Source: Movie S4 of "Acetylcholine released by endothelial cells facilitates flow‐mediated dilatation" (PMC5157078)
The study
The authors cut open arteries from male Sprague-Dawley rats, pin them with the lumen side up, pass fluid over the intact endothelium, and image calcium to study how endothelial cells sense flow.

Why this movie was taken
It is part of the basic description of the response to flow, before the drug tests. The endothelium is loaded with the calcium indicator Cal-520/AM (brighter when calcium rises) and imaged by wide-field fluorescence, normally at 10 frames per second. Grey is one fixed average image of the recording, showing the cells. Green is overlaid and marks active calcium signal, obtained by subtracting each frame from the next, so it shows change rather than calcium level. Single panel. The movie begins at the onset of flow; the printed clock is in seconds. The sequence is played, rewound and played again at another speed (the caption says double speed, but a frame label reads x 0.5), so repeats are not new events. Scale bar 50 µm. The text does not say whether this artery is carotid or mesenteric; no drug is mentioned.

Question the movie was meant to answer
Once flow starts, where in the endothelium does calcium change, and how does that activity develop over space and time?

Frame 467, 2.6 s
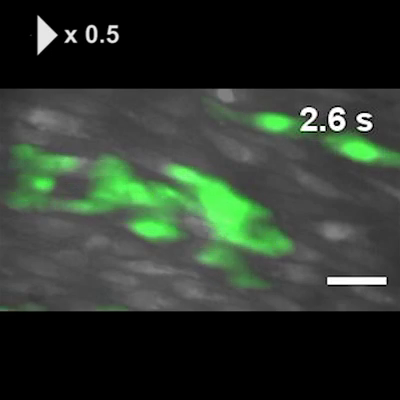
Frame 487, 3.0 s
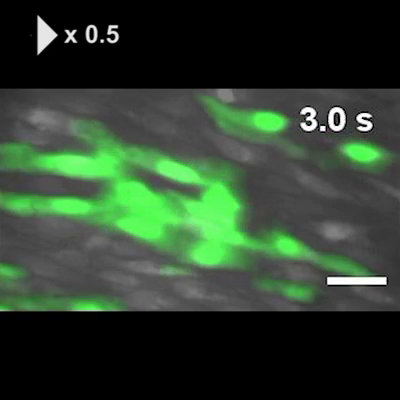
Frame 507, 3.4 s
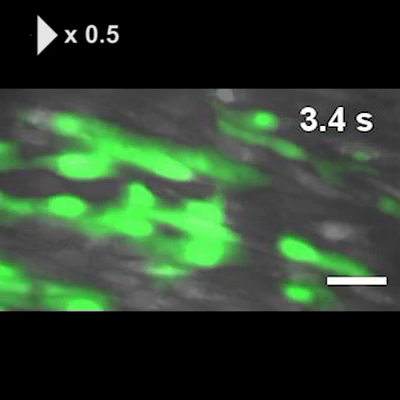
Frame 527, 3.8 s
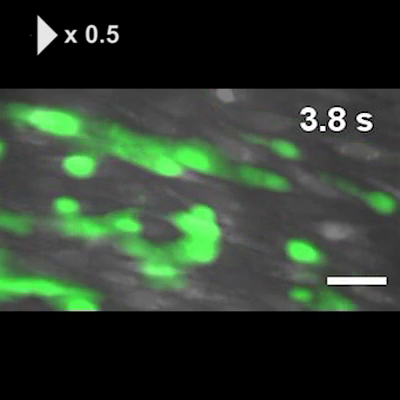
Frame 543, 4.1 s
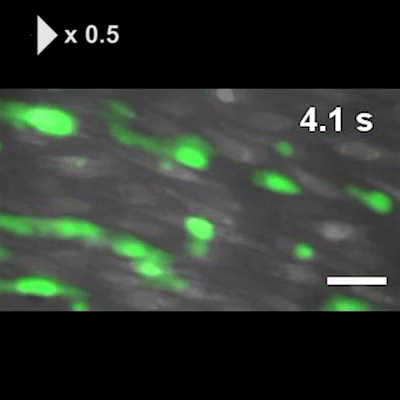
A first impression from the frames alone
Self-starting and recruited cells may have different internal calcium patterns: core-first in early starters, extension-first in late ones. Seen: the far-left cell at about 1.6 s and the lower oval and upper-right cells by 2.3 s first appear as compact ovals, and wider signal follows. Several late cells do the opposite. The cell above the upper band is active over 80-100 µm at 4.7 s and only a core by 5.3 s; the lower-left and right-edge cells also go from diffuse signal to a core. The notes treated core order as variable, but it may sort with onset time. Guess: early cells start release themselves near the perinuclear store, whereas late cells are entered from their edges by a neighbour's signal. Confounds: a thick core is detected first when a signal is weak, the late contraction may simply be the thickest part fading last, and the upper-left cell of the early group (extension first) is an exception.

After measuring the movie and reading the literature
Early and late cells: no core-versus-edge rule shown
When flow starts, 3 of 8 early artery-lining cells and none of 16 late ones light up first at their middle, but most early cells also start at an end, most cells fade to their middle last, and a similar timing trend appears across the cell as along it, so a rule separating early from late cells is not shown.

The question is whether cells that fire first after flow release calcium around the nucleus, while later cells fill from their extensions inward. The tests that would settle it, dF/F in this field, cell outlines and a nuclear marker, cannot be run on a difference overlay.

What could be run mostly goes against a rule based on onset time. Signals that appear away from any earlier activity begin near a core in 3 of 11 early and 3 of 8 late cases. In hand-marked cells at half-peak, 3 of 8 early and 0 of 16 late cells are core-first (p 0.028), which favours the reader, but two of the three lead by only 0.01-0.02 s, under one 0.1 s step, and 5 of 8 early and 12 of 16 late cells are simply swept from one end. One upper-right cell cited as core-first starts off-core.

The individual sightings of the far-left cell, the lower oval and the cell above the upper band are correct. The late contraction to a core is not special to late cells: cores outlast flanks in 7 of 8 early and 13 of 14 late cells with a measurable end.

A trend remains: later cells have relatively earlier flanks, in this movie and in raw intensity from S2, 95 cores. It is not separable from the same measurement made across the cell; intervals for the difference include zero in all 8 settings. I infer that late points are simply surrounded by earlier ones. This is not proof: random centres in S2 give much weaker trends than cores, the along-cell trend passes the random-point limit in 4 of 6 main-movie settings, and the across-cell samples lie partly on neighbours.

The neighbour half of the idea is weaker than claimed but not excluded. Core starts were 5 of 13 in isolated cells and 0 of 13 beside earlier activity in one setting (p 0.039); three other settings gave p 0.10-0.67. Isolated origins lie near cores more than area predicts (6 of 19 against 10%), though a thick, bright core could produce this too.

The source paper already reports discrete subcellular origins and spread within and among cells. Its F/F0 kymograph appears to start between two cores. Figures 1, 3, 4, 5, 7 and 8 show no early-late comparison. Initiating and receiving cells are discussed in PMC12243451 and clustered starters in PMC4836367. What is left is a small, untested hint about isolated starters in one field.

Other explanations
A. Isolated starters begin near the core, recruited cells at an end, whatever the clock time. For: points (a), (e), (f) above. Against: 3 of 4 settings in a check are not significant; 8/13 isolated cells start off-core even in the best setting; Fig 4F places one origin between two cores. About 15%.
B. Onset time itself sorts the cells, as the first reader proposed. For: 3/8 v 0/16. Against: isolated origins 3/11 early v 3/8 late (p 1.0); the two late cells LL23 and LL24 start compact near their cores; no rho for start-site distance. About 5%.
C. Pure threshold or thickness effect: thick cores cross a fixed level first and fade last. For: late core-first counts fall from 2/14 to 0/14 with local normalisation; enrichment in (e). Against: the lag trend remains after normalisation. About 7% as sole cause.
D. Delayed nuclear calcium: fits cores outlasting flanks in 20/22 cells, but no nuclear marker; would not sort cells by onset. About 3% as cause of sorting.

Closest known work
Nearest: PMC5157078 (opened): same movie, subcellular origins and spread within and among cells. Left over: whether isolated starters begin near the core more often than recruited cells, which is not established here.
PMC12243451 (opened, passages): IP3 uncaging in intact arteries, initiating and receiving cells, regenerative transfer; core-versus-edge order not seen in passages read.
PMC4836367 (opened, passages): ACh in rat carotid; sensitive clusters start first and waves pass to neighbours; cell-level timing.
PMC6341391 (opened, passages): initiation sites and kymographs of spontaneous endothelial events; not sorted by onset.
PMC9328419 (opened, passages): states that local subcellular events grow into intercellular waves.

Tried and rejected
Core-first by onset time: 3/8 v 0/16 at half-peak but 3/11 v 3/8 for isolated origins. First S2 run had axes turned by 90 degrees by mistake; corrected, and kept as the across-cell control. High-pass S2 left only 16-30 cells. Flanks at 16-19 um ran into other cells. Neighbour state is a distance proxy (earlier green within 6.6 um of the start), not true contact; hand-marked cores miss dim cells, which inflates some origin distances. Not possible here: dF/F of this movie (only a difference overlay), a nuclear marker, confocal sections, cell outlines.

